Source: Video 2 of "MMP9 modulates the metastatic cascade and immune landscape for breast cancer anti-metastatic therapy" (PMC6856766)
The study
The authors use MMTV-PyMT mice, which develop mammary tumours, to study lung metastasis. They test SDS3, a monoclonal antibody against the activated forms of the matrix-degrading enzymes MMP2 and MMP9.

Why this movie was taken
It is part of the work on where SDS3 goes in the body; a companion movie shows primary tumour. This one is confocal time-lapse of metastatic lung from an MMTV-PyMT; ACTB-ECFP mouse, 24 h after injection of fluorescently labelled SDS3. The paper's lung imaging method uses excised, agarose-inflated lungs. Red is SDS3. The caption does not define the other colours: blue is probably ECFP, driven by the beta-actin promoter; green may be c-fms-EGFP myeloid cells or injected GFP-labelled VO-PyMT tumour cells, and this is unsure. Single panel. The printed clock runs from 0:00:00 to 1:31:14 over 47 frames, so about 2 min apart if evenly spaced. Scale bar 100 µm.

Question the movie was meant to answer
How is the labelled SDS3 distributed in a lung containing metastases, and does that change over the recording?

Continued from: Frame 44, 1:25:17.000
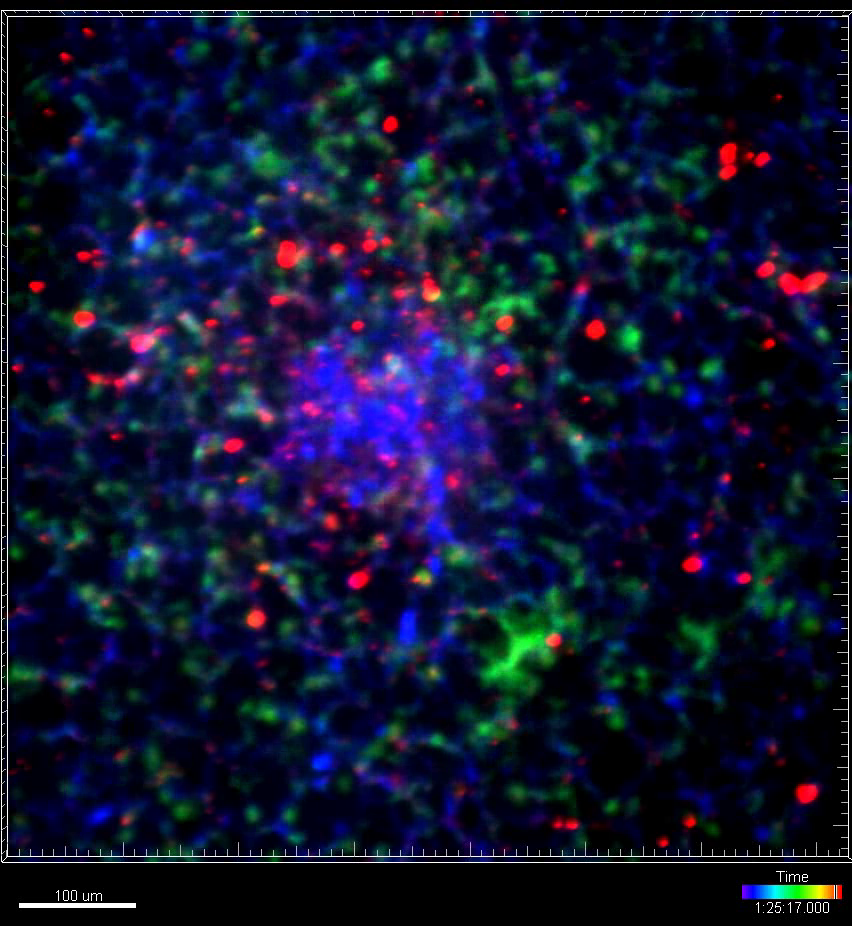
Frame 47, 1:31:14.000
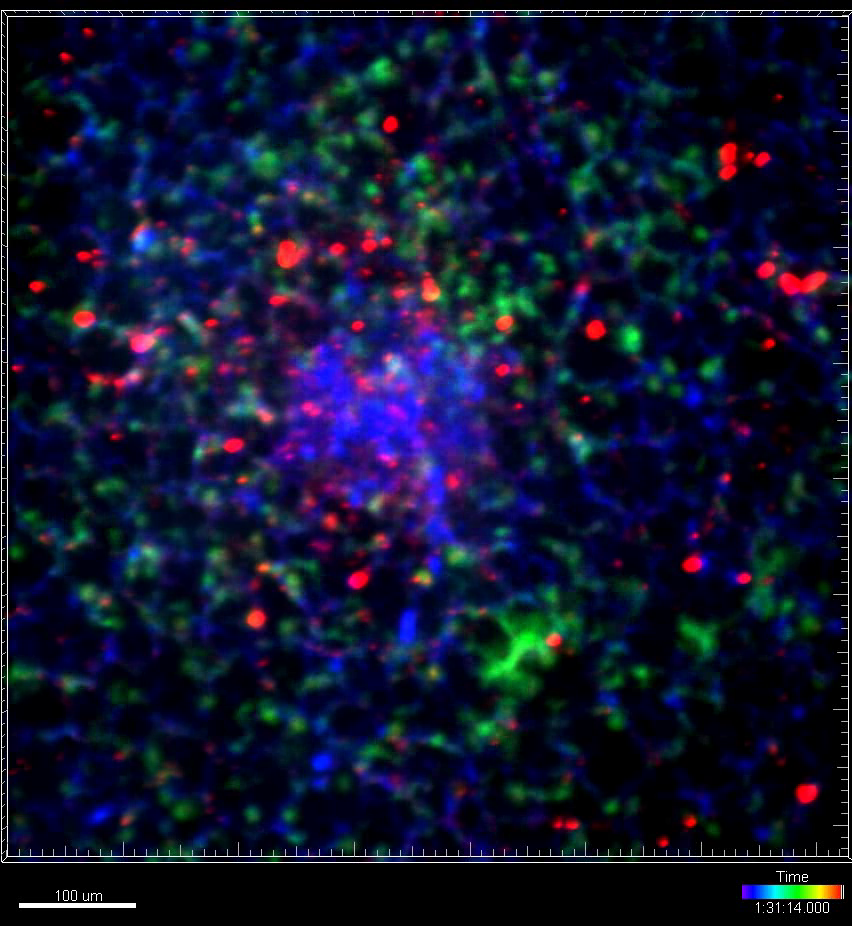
The third-label group at the metastasis margin keeps remodelling up to the end, while the antibody beside it stays fixed. Its curved band over the rounded SDS3 deposit breaks into a lobed, patchy network, with more signal on the side facing the metastasis and toward the teardrop-shaped deposit. Cells are probably extending short processes or shifting against one another, though changes in depth could contribute. The teardrop deposit still overlaps the label on its lower side, after about 50 minutes, so a lasting association remains likely but uptake is unproven.

The SDS3-carrying cell stretches away again with its antibody spot at the rear, about 36 µm from the deposit it left. Elsewhere the system is quiet: the cluster below the metastasis keeps its branched form, the rounded body beside the farther airspace stays parked, and the edge chain does not separate further.

Over 91 minutes, nearly all SDS3 stays put: among spots that could be followed from start to end, half moved less than 1 µm once the shared tissue shift was removed. The clear exception rides with a third-label cell. That fits mostly anchored or sedentary antibody with rare transport by motile cells; this movie cannot distinguish enzyme binding from phagocytic storage.

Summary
The metastasis is probably the dense ECFP-bright cell mass, and the surrounding dark spaces are probably alveoli. SDS3 had 24 hours to arrive before imaging and sits in compact, often cell-sized deposits, over a dimmer haze in the metastasis. Nearly all deposits kept their place for 91 minutes, as expected of antibody bound to anchored enzyme or stored in sedentary cells.

Third-label cells were more active. One spread beside the largest near-margin deposit by about 0:43, contracted against it, and left at about 0:57–1:01 carrying a 7–8 µm SDS3 spot, which ended 36 µm from the deposit's centre. Two other margin deposits gained overlap without moving: a rounded one at about 0:12–0:30 and more weakly later, and a teardrop-shaped one from about 0:40 to the end. Beside a farther airspace, a process touched a deposit at about 0:34–0:47 and withdrew without visible cargo. Below the metastasis, a cluster remodelled around a fixed deposit.

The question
SDS3 is concentrated along the metastasis margin, with smaller spots and diffuse signal inside it, and other deposits scattered through distant lung. It is therefore enriched at the metastasis but not confined to it. The distribution barely changes: of 175 spots followed from start to end, the median moved under 1 µm after removing a 4 µm shared tissue shift, and nine moved more than 3 µm. Rare exceptions are the carried spot and deformation of the chain at the field edge.

The movie answers where SDS3 lies and whether it moves clearly for this field and period. It only partly addresses targeting, because it has no control antibody, no metastasis-free lung and no readout of active MMP. A companion movie of lung given labelled IgG1 also shows label in tissue, so retention alone does not prove enzyme binding. Nor is stillness general: in a companion movie of another metastasis, cell-sized SDS3 bodies appear and change place around the mass over hours. This movie cannot show delivery, and if the lung is excised, blood-borne redistribution was impossible. The abrupt third-label dimming at 1:09 is probably an imaging change, which limits late comparisons.

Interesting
1. Most large SDS3 deposits show little third-label signal, even far from the metastasis. The main carriers may be another cell type, such as neutrophils or unlabelled macrophages, or SDS3 may be outside cells. Alveolar macrophages are plausible: other work describes sessile ones in live mouse alveoli [PMC12890529] and high expression of the Fc receptors FcγRI and FcγRIV [PMC8620503]. Confidence that overlap is sparse is moderate; carrier identity is unknown. Test with Ly6G, SiglecF and F4/80 staining, labelled isotype antibody and MMP9-deficient mice.

2. A motile third-label cell transports SDS3. It held faint, diffuse SDS3 before touching the deposit and a compact spot afterwards, with similar total signal, so it may have brought its cargo and condensed it rather than taken it from the deposit. Confidence is high that the spot moves with the cell, low for its source. Test with volumetric imaging, a pH-sensitive SDS3 conjugate and Fc-receptor blockade.

3. Some deposits deform without leaving. The edge chain's lobes join by about 0:36, and its end lobe separates between 0:53 and 1:07. Live, SDS3-loaded cells could be changing shape or fragmenting. Confidence is low to moderate, as depth changes could contribute. Test with membrane and death dyes in thinner-step volumes.

